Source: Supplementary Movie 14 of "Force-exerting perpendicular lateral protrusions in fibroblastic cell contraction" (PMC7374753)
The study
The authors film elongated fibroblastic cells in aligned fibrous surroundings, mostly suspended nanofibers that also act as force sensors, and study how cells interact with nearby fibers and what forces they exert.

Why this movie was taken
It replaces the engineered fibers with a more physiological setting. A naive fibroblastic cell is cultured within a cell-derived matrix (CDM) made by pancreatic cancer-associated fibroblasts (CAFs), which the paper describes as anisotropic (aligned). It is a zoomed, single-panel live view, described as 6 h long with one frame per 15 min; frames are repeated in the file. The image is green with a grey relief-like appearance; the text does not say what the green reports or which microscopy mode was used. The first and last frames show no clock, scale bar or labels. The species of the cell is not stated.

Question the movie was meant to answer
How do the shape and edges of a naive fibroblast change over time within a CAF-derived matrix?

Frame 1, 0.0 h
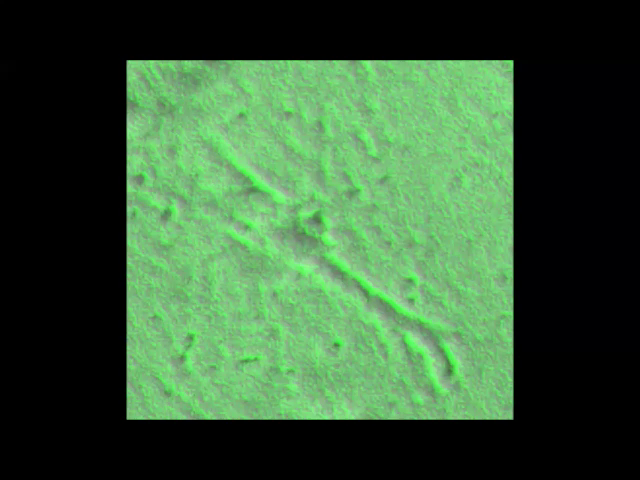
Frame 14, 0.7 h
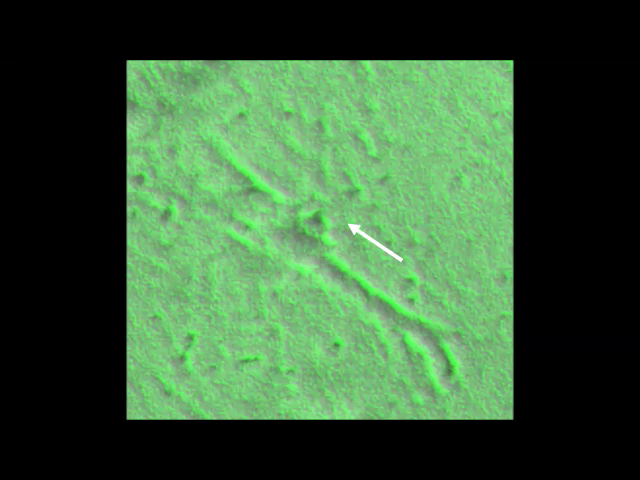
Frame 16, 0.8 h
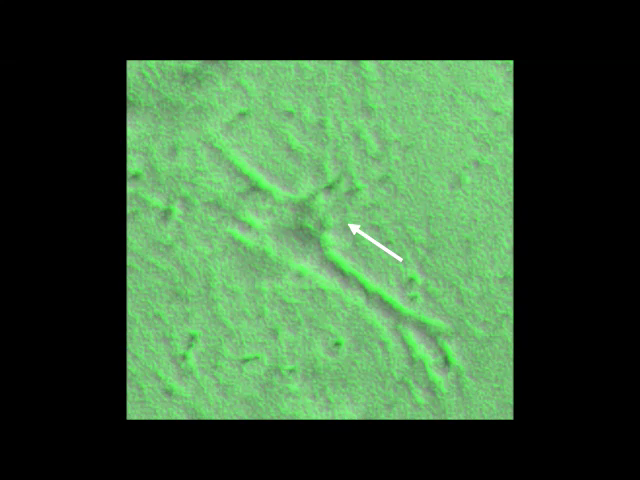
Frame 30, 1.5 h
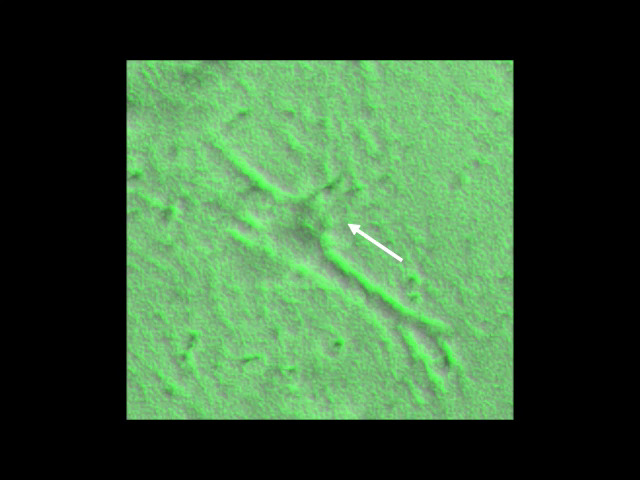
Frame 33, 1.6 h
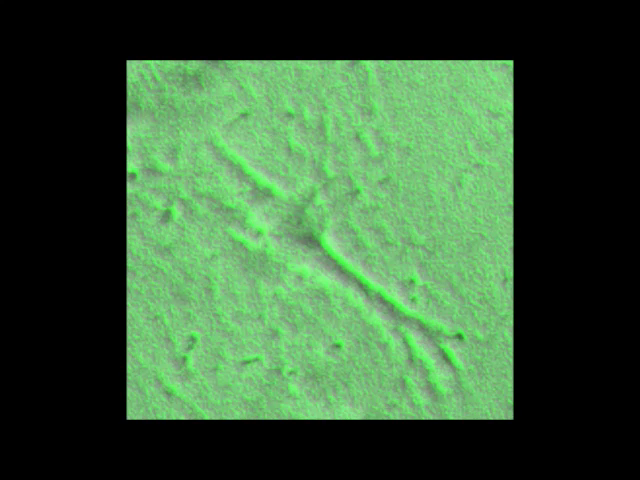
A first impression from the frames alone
A curled ring on the flank is replaced at the same site by a tapered extension, then a blurred stub. Seen in frames: a ring-shaped fold in the first image, a tapered extension crossing the cell axis in the second, a stub in the third, and no distinct protrusion in the fourth. The authors' arrow and legend call it a swirling three-dimensional twine. On suspended fibers they describe ruffles condensing into twines. Inference: one structure may uncurl and condense, or the ring may collapse and a new protrusion grow from the same site. The images are too sparse to show the path, the swirl or the height.

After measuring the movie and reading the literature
A curled side fold gives way to a spike
In one fibroblast lying in matrix made by cancer-associated fibroblasts, a small ring-shaped fold on the cell's side is replaced one image later by a thin sideways spike that then fades, but only eight still images exist, so nobody can see whether the ring became the spike.

Whether the ring became the spike cannot be tested: no image lies between them, nothing is labelled, and the one other CDM cell shows no such sequence (0 of 1, by eye). What follows is one event in one cell.

An elongated fibroblast in matrix made by pancreatic CAFs has a break in one long side. In the first image a ring-like fold about 30-35 pixels across sits there. In the second the ring is gone and a narrow spike points outward from the adjacent edge. In the third the spike is fainter and turned about 15 degrees. In the fourth it is absent, and by the fifth the side is continuous.

The spike's coming and going is real change: at each step line strength at the site changed more than at any of 100 background points (-7.8, +3.5, +6.9; background maxima 3.3, 2.7, 3.8), while a later pair of images was ordinary. Distant debris moved three pixels or less. Other measurements are weaker. Static matrix marks are as dark as the third image's line at 4 of 60 points. The ring scores 30.8, but background reaches 27.3 in the same image and 29.6 in another, so it rests mainly on visible shape. The spike base is about 23 pixels from the ring core, and a dot beside the cell does move. Two details of the first reading need correcting: the spike leaves the flank outward rather than crossing the cell, and image three still holds a line.

Time is the main limit. The file holds eight pictures; 6 hours at 15 minutes would need about 25. The true interval is 15 minutes or longer, while on suspended fibres ruffles become twines within 100 seconds.

The best account, inferred, is ordinary lateral ruffling with a twine-like protrusion that is later lost. On fibres the paper shows loop-shaped actin-rich ruffles. A closing circular ruffle followed by an unrelated protrusion, direct uncurling, a moved matrix body and shading remain possible in that rough order or lower. Coiling ruffles and buckling filopodia in collagen are known.

The authors' white arrow is on from frame 4 to 32 and their legend names a 3D swirling twine. They do not describe the ring, the spike's loss or the closing flank; swirl and height cannot be verified here. Supplementary Figure 5 shows what appears to be the other CDM cell. Already pointed out, one event: low interest.

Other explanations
1. One structure uncurls and condenses into the spike: about 0.15. For: adjacent positions, consecutive images. Against: no intermediate, offset, long interval, no repeat. Not excluded.
2. Circular dorsal ruffle or macropinocytic cup that closed, then an unrelated protrusion: about 0.12. For: closed outline, dark core. Against: single image, no label, no stimulus described.
3. Matrix fibre, debris or rounded body on the cell, moved by it: about 0.08. For: some background features are as ring-like or line-like, and one dot near the cell does move. Against: line changes exceed all 100 background points.
4. Focus or shading artefact: about 0.05. For: the relief shadow runs across the flank, so fading may partly be orientation. Against: debris template correlations are stable after image 1 (0.61-0.77). The drop from image 1 to later images cannot separate noise from a small focus step.

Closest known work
Nearest: PMC7374753 (source, opened): same arrowed event, named a swirling twine; ruffle-to-twine on fibres. Left as new: only the stage-by-stage description in 1 cell.
- PMC8960877 (opened, passages): filopodia rotate, buckle and coil, including in 3D collagen, over seconds. Differs: labelled thin filopodia, no ring fold.
- PMC10497540 (opened, passages): ruffles coil around suspended fibres, one rotation about 350 s. Differs: leading edge, fibres.
- PMC11507850 (opened, passages): review; crossing and twisting tent poles collapse a ruffle veil into a macropinosome. Makes rival 2 a known kind.
- PMC5481797, PMC4289068 (abstracts only): ring-shaped dorsal actin waves that collapse.

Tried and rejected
- Whole-patch phase correlation for drift: one region matched at 0.99 with little informative texture and another contains the cell; small debris templates used instead.
- Ring template: later images match at 0.56-0.65 against 0.49-0.57 for the next best, because the flank itself matches; cannot follow the ring.
- Unconstrained line search picked up the flank in most images; one background point also reached -10.1 in image 3.
- Absolute line darkness with 14 background points: replaced, since 60 points showed matrix marks as dark as image 3's line. Paired change used instead.
- Flank continuity trace jumped to the arrow and other ridges; judged by eye.
- Swirl, handedness, height and speed: not measurable; no scale bar, contradictory clock.

